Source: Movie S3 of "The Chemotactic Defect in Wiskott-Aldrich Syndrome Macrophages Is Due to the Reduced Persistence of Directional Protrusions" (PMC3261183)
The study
WASp is a protein that promotes actin polymerization. The authors use mouse RAW/LR5 monocyte/macrophage cells with WASp knocked down by shRNA, and primary mouse macrophages lacking WASp, to test what WASp and its tyrosine phosphorylation do in the response to the chemoattractant CSF-1.

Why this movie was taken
It shows the phosphorylation-mutant line in the micropipette assay, for comparison with control-shRNA and WASp-knockdown cells. These are WASp-knockdown cells stably expressing WASp Y291F, which cannot be phosphorylated at tyrosine 291. Cells were serum-starved overnight. A micropipette with 10 nM CSF-1, under pressure to make it flow out, is brought in after about one minute of baseline imaging. Images are greyscale from a 20x phase objective, with no fluorescent marker. By the methods, one frame every 5 s for 6 min, which fits the 72 frames; no clock or scale bar is printed. The pipette is not labelled; the bright object at the top of the last frame may be it, but this is unsure.

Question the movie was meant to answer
How does the cell edge behave before and after the CSF-1 source is introduced, including when, where and for how long any change occurs?

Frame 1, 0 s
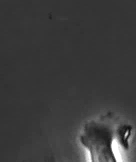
This is a macrophage-lineage cell whose edge is driven outward by actin polymerization. From other work, CSF-1 binds its receptor tyrosine kinase, CSF-1R, which signals through PI3K and Rho-family GTPases. Cdc42 and membrane phosphoinositides open autoinhibited WASp, and WASp then activates Arp2/3 to nucleate the branched actin that pushes the membrane forward. Phosphorylation of tyrosine 291 is thought to strengthen or prolong the open state. In this line Y291F WASp stands in for the depleted protein, so WASp can presumably still bind Cdc42 and Arp2/3 but cannot receive that phosphate. The experiment asks whether such a cell can start a protrusion toward a local CSF-1 source, aim it and sustain it.

The cell is now in its starved baseline, when starvation should have lowered signalling and left CSF-1R available at the surface. No pipette is evident, and the space ahead of the cell is empty. The cell's thick body runs out of the field, with strong phase halos along its steep sides, while its free end broadens into a lower, irregular margin with small dark patches, possibly ruffles or folds. A compact dark structure beside it may be another lobe or a neighbour. Whether this margin is active cannot be judged from one frame.

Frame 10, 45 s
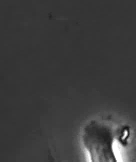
Before the CSF-1 source arrives, the cell makes no net protrusion. Its edge is being remodelled in place, with slight withdrawal. The small lobe on the flank stands out at first, then merges into the margin over about 20-30 s, leaving a smoother contour. The dark patches ahead of the thick body fade and settle slightly back toward it, as weak ruffles or folds would if they flattened faster than they were renewed. A new faint dark spot forms at the near corner of the body from about 35-40 s. Probably some actin still turns over here, but without enough receptor-driven nucleation to outpace disassembly and membrane tension.

The compact structure beside the cell slowly shortens and rounds, and its bright centre roughly doubles in area, suggesting that it is pulling in and thickening. Whether it is a lobe or a neighbour remains open. No pipette is evident, so these changes are best read as unstimulated behaviour. They give the baseline: a margin that is not frozen, but neither advances nor favours a direction.

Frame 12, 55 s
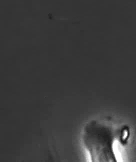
The cell stays at rest in its last seconds of planned baseline. Its free margin neither advances nor withdraws measurably over these 10 s, and the broad dark body behind it keeps its outline. The small dark patch ahead of the body persists in nearly the same place, so the slight settling seen earlier has levelled off. Whatever actin assembly continues here is probably balanced by disassembly and membrane tension.

The one steady change is in the compact structure beside the cell: its slanted, hooked lower end draws in, leaving a smoother, upright oval around the bright centre. This continues its earlier rounding, as expected if cortical tension is drawing in a small lobe or a poorly spread neighbour. Because it began well before any pipette was evident, it is not a response to CSF-1. With no source visible yet, this nearly still margin is the reference for judging a response.

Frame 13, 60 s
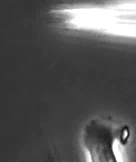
The cell is probably meeting its CSF-1 source for the first time, but its edge has not yet responded. A large, bright, tapered object has entered the empty space beyond the free margin between 55 and 60 s. Its timing and shape fit the micropipette, though it is blurred and may still be moving or out of focus, so the position of its opening is uncertain. The margin, the thick body and the rounded structure beside it keep essentially the same outlines, with no ruffle or extension toward the object.

This stillness does not show a defect. CSF-1 must first cross the gap by flow and diffusion, then bind CSF-1R and trigger signalling to Cdc42, WASp and Arp2/3 before actin can push the membrane, so some delay is expected whichever WASp is present. About 60 s is therefore the earliest visible reference for timing a response, although when CSF-1 reaches the cell is unknown.

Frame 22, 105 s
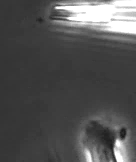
The cell has still not protruded toward CSF-1, about 45 s after the pipette appeared. The pipette is now in focus and nearly stationary, its open end across the gap from the cell. The free margin stays where it was, so if CSF-1 has reached its receptors, any new actin is not yet giving net advance. Delivery time is unknown, so this could be lag or a weak response of Y291F cells.

The cell does make small rearrangements. The dark patch ahead of the body fades by about 90-105 s, and the dark body widens slightly toward the flank lobe or neighbour. That compact structure changes most: its bright centre stops growing at about 50-60 s, then shrinks steadily until it is lost by about 95-105 s, leaving a small dark oval. It has probably thinned or been drawn in, reversing the thickening seen in the baseline, although a focus change could contribute. The reversal begins just as the pipette comes in, perhaps slightly before it, and the structure was already remodelling, so it cannot be assigned to CSF-1.

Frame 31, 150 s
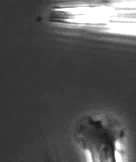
The cell now begins a visible response: its free end ruffles and spreads, about 50-60 s after the pipette appeared. A dark fold grows on the part of the margin facing the source from about 110-120 s, at a faint dark spot that was already there in the baseline, then thickens and becomes jagged by 130-150 s. The site of ruffling may therefore be partly set before the stimulus. The thin margin moves outward along the front and the flank nearer the pipette opening, where small dark patches give it a scalloped edge. On that near side it gains about 40-50% of the width of the cell's neck by 150 s.

This probably reflects CSF-1R signalling raising Arp2/3-driven branched actin, with some membrane lifting into folds rather than advancing flat. Y291F WASp therefore does not prevent the start of protrusion, though other nucleation-promoting factors, such as WAVE2, could drive much of it. Whether the cell can sustain and aim this protrusion is still open.

The dark oval keeps shrinking and now lies within the margin's outline, so it is more likely a lobe or fold of this cell than a neighbour.

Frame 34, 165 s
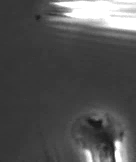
The cell keeps protruding, now about 100 s after the pipette appeared, and the response is turning from ruffling into broader, flatter spreading. The thin margin creeps outward in small steps through 165 s. It gains most on the flank nearer the pipette opening, with a smaller gain at the front, and its scalloped edge smooths into a rounded fan. That is what Arp2/3-branched actin would produce if it pushed a sheet along the substrate and not only lifted membrane into folds.

The dark fold stays almost in place while it condenses into a compact patch set further inside the advancing edge. It is probably a dorsal ruffle or thickened membrane left behind as the lamella extends. The dark oval pales and breaks up, in keeping with a fold of this cell being absorbed.

Y291F cells can therefore maintain protrusion for at least 50 s, with only a weak bias toward the source. The pipette shifts slightly away by 165 s, too recently to judge any effect.

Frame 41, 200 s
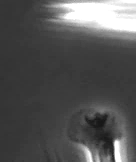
The cell sustains its protrusion to about 140 s after the pipette appeared, but the spreading is becoming uneven. The flank nearer the pipette opening keeps creeping outward and smooths into a broad, thin lobe that overhangs the narrower body by 190-200 s. The front gains only a little and the opposite flank gains almost nothing. This fits Arp2/3-driven actin assembly being stronger on the side nearer the source, though easier spreading on that side could also contribute.

The dark patch behind the leading edge grows instead of fading. Small folds appear beside it from about 170-180 s and join it by 190-195 s, making a larger, pronged mass. It is therefore probably an active dorsal ruffle, and not just membrane left behind as I suggested earlier. The last of the dark oval has merged into the margin.

Y291F cells can thus keep both ruffling and spreading going for roughly 90 s, with slow advance and a modest bias toward the source.

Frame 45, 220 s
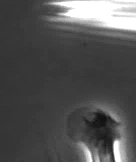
The cell's response is becoming more asymmetric: its thin lobe on the flank nearer the pipette opening keeps advancing, but it lifts or withdraws its margin on the opposite side. From about 205-210 s the dorsal ruffle extends along the front toward that far flank. By 215-220 s it reaches the edge as a dark, pointed fold, and the rounded shoulder there has become a straighter slope with a brighter phase halo, as expected of a thicker, steeper edge. Actin there is probably lifting membrane into folds, while weak adhesion or myosin contraction draws the margin back.

The near-source lobe becomes smoother and rounder. Its front still moves toward the opening, by about a tenth of the neck's width in 20 s, while its overhanging rear corner draws in by 220 s. This is less than half the speed of the first minute of protrusion, so the cell has passed from fast early spreading to slower advance, with vigorous ruffling, about 160 s after the pipette appeared. After roughly 110 s of response, this Y291F cell is still gaining ground toward CSF-1 on one side while giving it up on the other.

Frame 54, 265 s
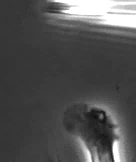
The cell keeps up its slow, steady advance toward CSF-1. The thin lobe gains about a quarter of the neck's width at its front over these 45 s, at about the same pace as just before, and its rear corner draws in. The lobe therefore shifts toward the pipette opening more than it enlarges, as expected if actin assembly stays concentrated at the source-facing edge while the rear of the lobe contracts or loses adhesion. Small dark folds appear along its rim by 250-265 s, probably new ruffling where Arp2/3-driven actin lifts the membrane.

The dorsal ruffle reorganizes as well: a bright centre opens within it at about 240 s and becomes a dark-rimmed ring by 260-265 s. This may be a circular ruffle or cup closing into a macropinosome; in other work, starved macrophages given CSF-1 make large circular ruffles and macropinosomes as they spread (PMC8355319). Uptake is not shown here. On the far flank, the pointed fold shrinks into short, jagged projections along a drawn-in margin.

This Y291F cell thus remains responsive about 205 s after the pipette appeared, with clearer bias toward the source.

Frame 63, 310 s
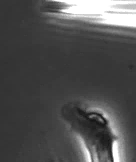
The cell narrows its protrusion while the tip keeps gaining ground, about 250 s after the pipette appeared. The near-source lobe advances toward the pipette opening by about a fifth of the neck's width over these 45 s, only slightly slower than before. Its rear corner darkens into a fold at about 270-280 s and is then drawn in. The front beyond the ruffle settles back slightly, and the far flank's jagged projections dwindle to about one. Actin assembly probably persists at the tip while contraction or weak adhesion withdraws the sides, so the cell is turning a broad fan into a narrower, more polarized protrusion.

The ring does not close as a macropinosome would, so that suggestion is weakened: it widens by about 275-285 s into a bright, dark-rimmed lens, then largely keeps its form. It could be a large open cup, a raised fold or a fluid-filled space, which phase contrast cannot separate. A dark ridge grows from it toward the lobe from about 275 s and lengthens to 310 s, probably dorsal ruffling extending sideways.

This Y291F cell thus keeps ruffling and advancing toward CSF-1 on a narrowing front.

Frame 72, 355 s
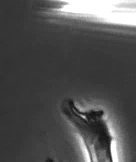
The cell ends the movie still ruffling strongly and still advancing, about 295 s after the pipette appeared. The near-source lobe narrows into a blunt finger whose tip gains about another fifth of the neck's width toward the pipette opening. A dark fold rises on its outer rim at about 330 s and fades by 355 s. The front beside it becomes hollowed, while a new fold at its far end appears at about 330 s and thickens into a dark knob by 340-345 s. Actin-driven lifting of membrane at both ends, with withdrawal between them, would explain this, although a very thin sheet may remain in the hollow.

The lens does collapse after all, by about 335-340 s, as a long, bright slit opens along the ridge into the lobe. No separate rounded vesicle appears, so a shifting groove between dorsal folds is likelier than completed macropinocytosis.

In this one Y291F cell, the response therefore lasts at least four minutes. Its leading tip ends a little more than one neck width ahead of the starved margin, having closed about a quarter of the gap to the opening, even as the pipette drifted slightly away.

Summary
In macrophages, other work shows that CSF-1 binds CSF-1R and signals through PI3K and Cdc42 to WASp, which activates Arp2/3 to build branched actin that pushes the edge outward. This knockdown cell carries WASp that cannot be phosphorylated at Y291. From 0 to 55 s the starved cell remodels its margin without net protrusion. The probable CSF-1 pipette appears at 55-60 s, but the margin does not advance until about 110 s, when it starts to spread and a fold grows facing the source. By 165 s the cell has spread into a thin fan, gaining most on the flank nearer the opening. That side then keeps advancing to the end at less than half the early speed, without a clear stop. The far flank draws in from about 205 s, and the fan narrows into a blunt finger angled toward the opening, still ruffling at 355 s. Nucleators other than WASp, such as WAVE2, may supply part of this actin.

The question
The movie answers this for one cell. Before the source, the edge remodels without net advance (0-55 s). The response begins about 50-60 s after the pipette appears, as a fold and spreading at the free end (110-150 s). Protrusion is fastest until about 165 s and strongest on the flank nearer the opening, while the far flank withdraws from about 205 s. Advance toward the source and ruffling both last at least four minutes, to the end; the tip gains a little more than one neck width, about a quarter of the gap. In the control movie, jagged ruffles also start about a minute after the pipette appears, and the edge facing it advances. In the knockdown movie the cell already ruffles before the source, then makes only a pointed extension toward it, drawn back by about 310 s, while another side withdraws. This Y291F cell therefore starts and sustains a response better than that knockdown cell, but as a smoother, thinner sheet than the control. CSF-1 arrival is not visible, pipette distances differ greatly, and one movie per line cannot show whether phosphorylation matters.

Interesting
1. The dorsal ruffle forms a ring by 260-265 s, opens into a lens by about 280 s, then collapses by about 340 s into a slit without a visible vesicle. Starved macrophages given CSF-1 make circular ruffles and macropinosomes in other work (PMC8355319). This cell may build cups but fail to close them, or these may be shifting folds. Confidence is low; fluorescent dextran uptake and a membrane marker, compared with cells rescued by wild-type WASp, would test it.

2. The tip keeps advancing while the sides and front draw in from about 205 s, turning a fan into a finger. Actin assembly may become confined to the source-facing edge while contraction or weak adhesion withdraws the rest. The change is clear, its cause a guess; interference reflection imaging, a paxillin reporter and myosin inhibition could separate these.

3. The flank structure thickens until about 50 s, then shrinks and has merged into the spreading margin by 200 s. If it is part of this cell, it could supply membrane for protrusion. Its reversal begins about when the pipette arrives, too early to credit to CSF-1 safely. Confidence is low because it could be a neighbour; a membrane dye with three-dimensional imaging would show whether they are continuous.

